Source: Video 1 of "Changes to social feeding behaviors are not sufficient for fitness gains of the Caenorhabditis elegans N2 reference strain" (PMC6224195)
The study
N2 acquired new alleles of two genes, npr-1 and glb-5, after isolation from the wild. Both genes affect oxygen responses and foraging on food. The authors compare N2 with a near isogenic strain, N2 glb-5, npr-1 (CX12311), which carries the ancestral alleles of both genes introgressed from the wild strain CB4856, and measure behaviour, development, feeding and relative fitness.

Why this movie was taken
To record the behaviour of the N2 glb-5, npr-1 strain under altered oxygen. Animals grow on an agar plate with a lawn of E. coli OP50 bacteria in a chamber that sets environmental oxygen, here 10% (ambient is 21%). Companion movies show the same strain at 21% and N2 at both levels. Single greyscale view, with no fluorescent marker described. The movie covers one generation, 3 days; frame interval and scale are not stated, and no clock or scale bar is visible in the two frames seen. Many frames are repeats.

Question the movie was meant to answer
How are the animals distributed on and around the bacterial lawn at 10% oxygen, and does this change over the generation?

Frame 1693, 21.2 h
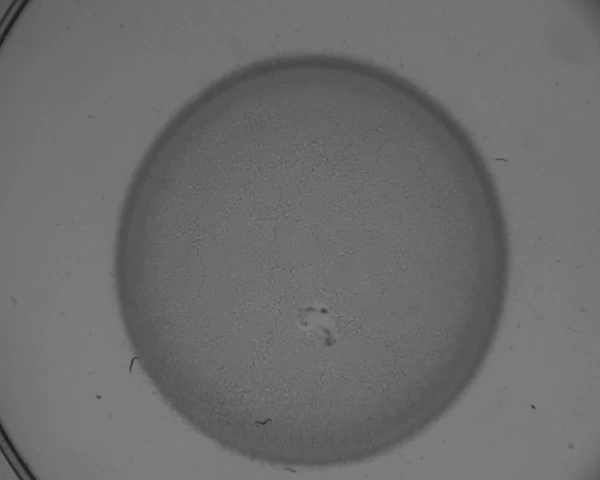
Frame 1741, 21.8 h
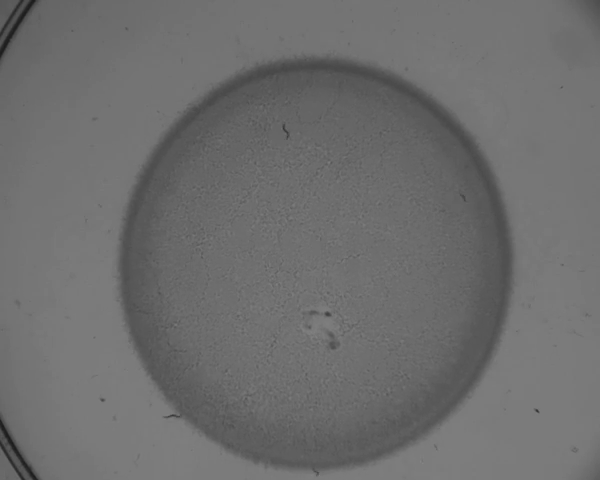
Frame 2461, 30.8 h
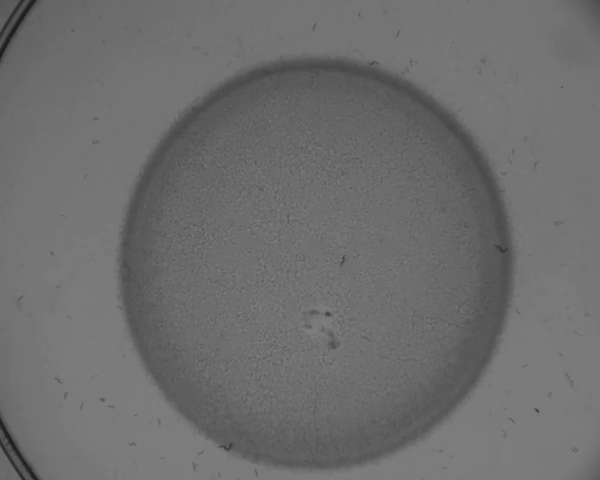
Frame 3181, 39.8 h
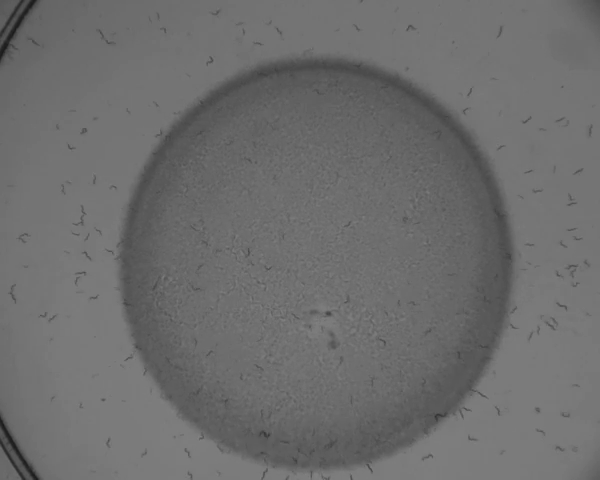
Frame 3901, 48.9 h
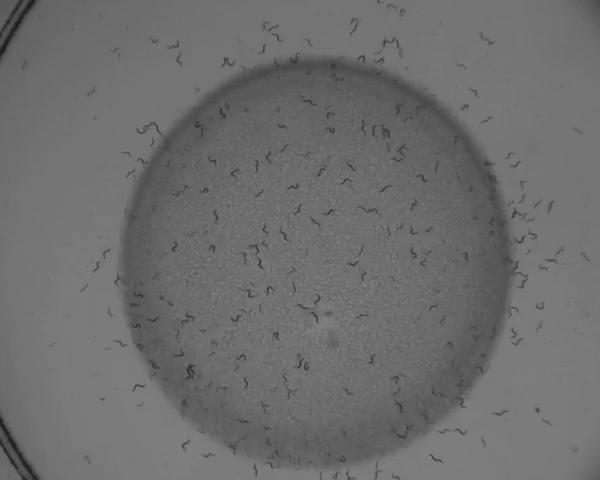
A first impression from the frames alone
Larvae live mostly off the food, then the brood enters it within about eight hours. Young larvae would be expected to stay on bacteria. Here most lie on bare agar from about 28 to 41 h, some many body lengths from the rim. They then fill the interior by 47-49 h, while the visible off-food count falls from about a hundred to about sixty (earlier notes). The background does not predict an age- or time-linked switch. Possible causes are early larval avoidance of lawn carbon dioxide or very low oxygen, a stage-dependent change in food attraction, or slowing lawn respiration. Part of the interior gain may be larvae growing into view.

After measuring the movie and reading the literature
Young worms gather beside food before entering it
In three of four films, one plate each, most of the young worms that can be seen are at first on the agar around the bacterial lawn; a clear later move inward is seen in only one film (N2 at normal oxygen), and eggs laid off the lawn or larvae hidden inside it could account for part of the pattern.

Limits first. Eggs, individual tracks, larvae submerged in the lawn and gas levels cannot be read from these films, and there is one plate per condition. What follows is about visible animals.

The first reader saw young larvae around, not in, the lawn, then an inward move. The first half holds. In the main movie 62-89% of small visible animals are on agar from 27 to 37 h, half at 39 h and 19% by 49 h. They move and double in length and are plain in raw frames. The same early majority occurs in Videos 3 and 4, so in 3 of 4 movies. It is absent in Video 2, the ancestral-allele strain at 21% oxygen, where larvae emerge at the rim.

The second half is clear in only one movie. In Video 4 (N2, 21%) about 130 animals outside fall to 50 while interior and rim rise from 51 to 241, and density moves in with the rim first and the centre last. In main the lawn gains about 100 animals from 41.5 to 49 h while in-frame agar loses about 29, and interior motion was already rising from 31-34 h. Part of that gain is therefore newly visible, newly hatched or off-frame animals. Video 3 shows no net agar loss and changes lighting at the critical time.

Could larvae simply hatch outside? In main and Video 3 adults are often on agar (10-17% and 39% of sightings before larvae appear), so this is open. Only the Video 2/4 pair speaks against it: adults are off the lawn equally rarely (2-3%), yet off-food larvae number about 0 and 130. First larvae are patchy, as clutches would be. Core lawn density is unchanged during entry in main and Video 4, so visible depletion is an unlikely trigger.

The pattern resembles published oxygen-gated CO2 avoidance (PMC3868554), but N2 has the larger off-food share at 21%, opposite to that prediction, and lawns differ in thickness. Bacterial trails on the agar may feed the larvae outside.

The source paper uses the videos only for bordering and calls the strains indistinguishable at low oxygen. Title and abstract searches found no report of this larval phase. I commit to a real early off-food phase (95%), real entry in Video 4 (85%), probable in main (55%), and leave the cause as inference (gas aversion 30%).

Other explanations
1) Hatch where laid, then wander in (about 40% as a major contributor). For: before larvae appear 10-17% of adult sightings are on agar in main and 39% in Video 3; in main objects over 14 px at 22-31 h are about as frequent on agar (0.3-1.8 per frame) as in the interior (0.3-1.8). First off-food larvae are angularly patchy (30-degree bins 10-127 in Video 4) and 15-29% stay in place early, as near clutches. PMC10335835: prefers to lay on the lawn, with baseline off-lawn laying. Against: only the Video 2 / Video 4 pair, where adults are on agar equally rarely (2-3%) but off-food larvae are about 0 versus 130. That pair also differs in adult position inside the lawn (rim versus interior). Biased laying is not excluded.
2) Larvae already hidden in the lawn that grow into view (nearly certain for part; about 30% that it explains most of the inside gain in main). For: gain over three times the visible loss, poor half-contrast recovery, rising interior motion in main from 31-34 h, Video 2 larvae surfacing only at 36 h. Against: Video 4 front and loss outside; Video 4 interior motion at its pre-hatch level (0.2-0.5% of pixels) to frame 1801 while agar rises from 0 to 7%.
3) Lawn consumed, so permissive (about 10%). Against: core density unchanged during entry in main and Video 4. Lower respiration without thinning is not excluded.
4) The agar is not bare (about 50% as contributor). Apparent bacterial trails and specks are visible, and off-food larvae grow, so they feed somewhere.
5) The off-food objects are artefacts (below 3%): visible by eye in raw frames.

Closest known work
Nearest opened: PMC3868554 (passages), O2-gated CO2 avoidance in N2, npr-1, glb-5;npr-1 and Hawaii. Same: the same genes and direction of gating by O2. Differs: microfluidic gas gradients; no larval lawn occupancy in the passages read. What is left as new: the off-lawn phase of growing larvae beside food, in 3 of 4 plates, and its outside-in end in one.
PMC10077061 (passages opened): adults leave food at 1-3% O2, 5% not effective. Differs: day-one adults, severe hypoxia.
PMC10335835 (passages opened): laying mostly on the lawn, predators push laying off. Bears on the hatching rival.
Abstract openings only: PMC3937155, npr-1 decides dispersal through the lawn or edge aggregation; PMC5579267, larvae make adults leave food; PMC10752585, food leaving arises from roaming; PMC4445038, L1s hatched without food disperse.
Ten title/abstract searches found no report of a well-fed larval off-lawn phase followed by entry.

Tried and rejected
Tracking across the rim: rejected, kept frames are minutes apart. Inside/outside body length as proof of transfer: inconclusive, lawn contrast shortens objects. Interior motion as a test for hidden larvae: flat in Video 4, but rises in main from about 31-34 h, which counts against an empty lawn there. Video 3 inside counts: set aside, jump from about 25 to 98 at a lighting change. Implantation in Video 2: 0-2 donors, uninformative. Clock times for Videos 3 and 4 assume 72 h spread evenly over the file. Clumping in Video 2 makes counts after about 45 h underestimates.

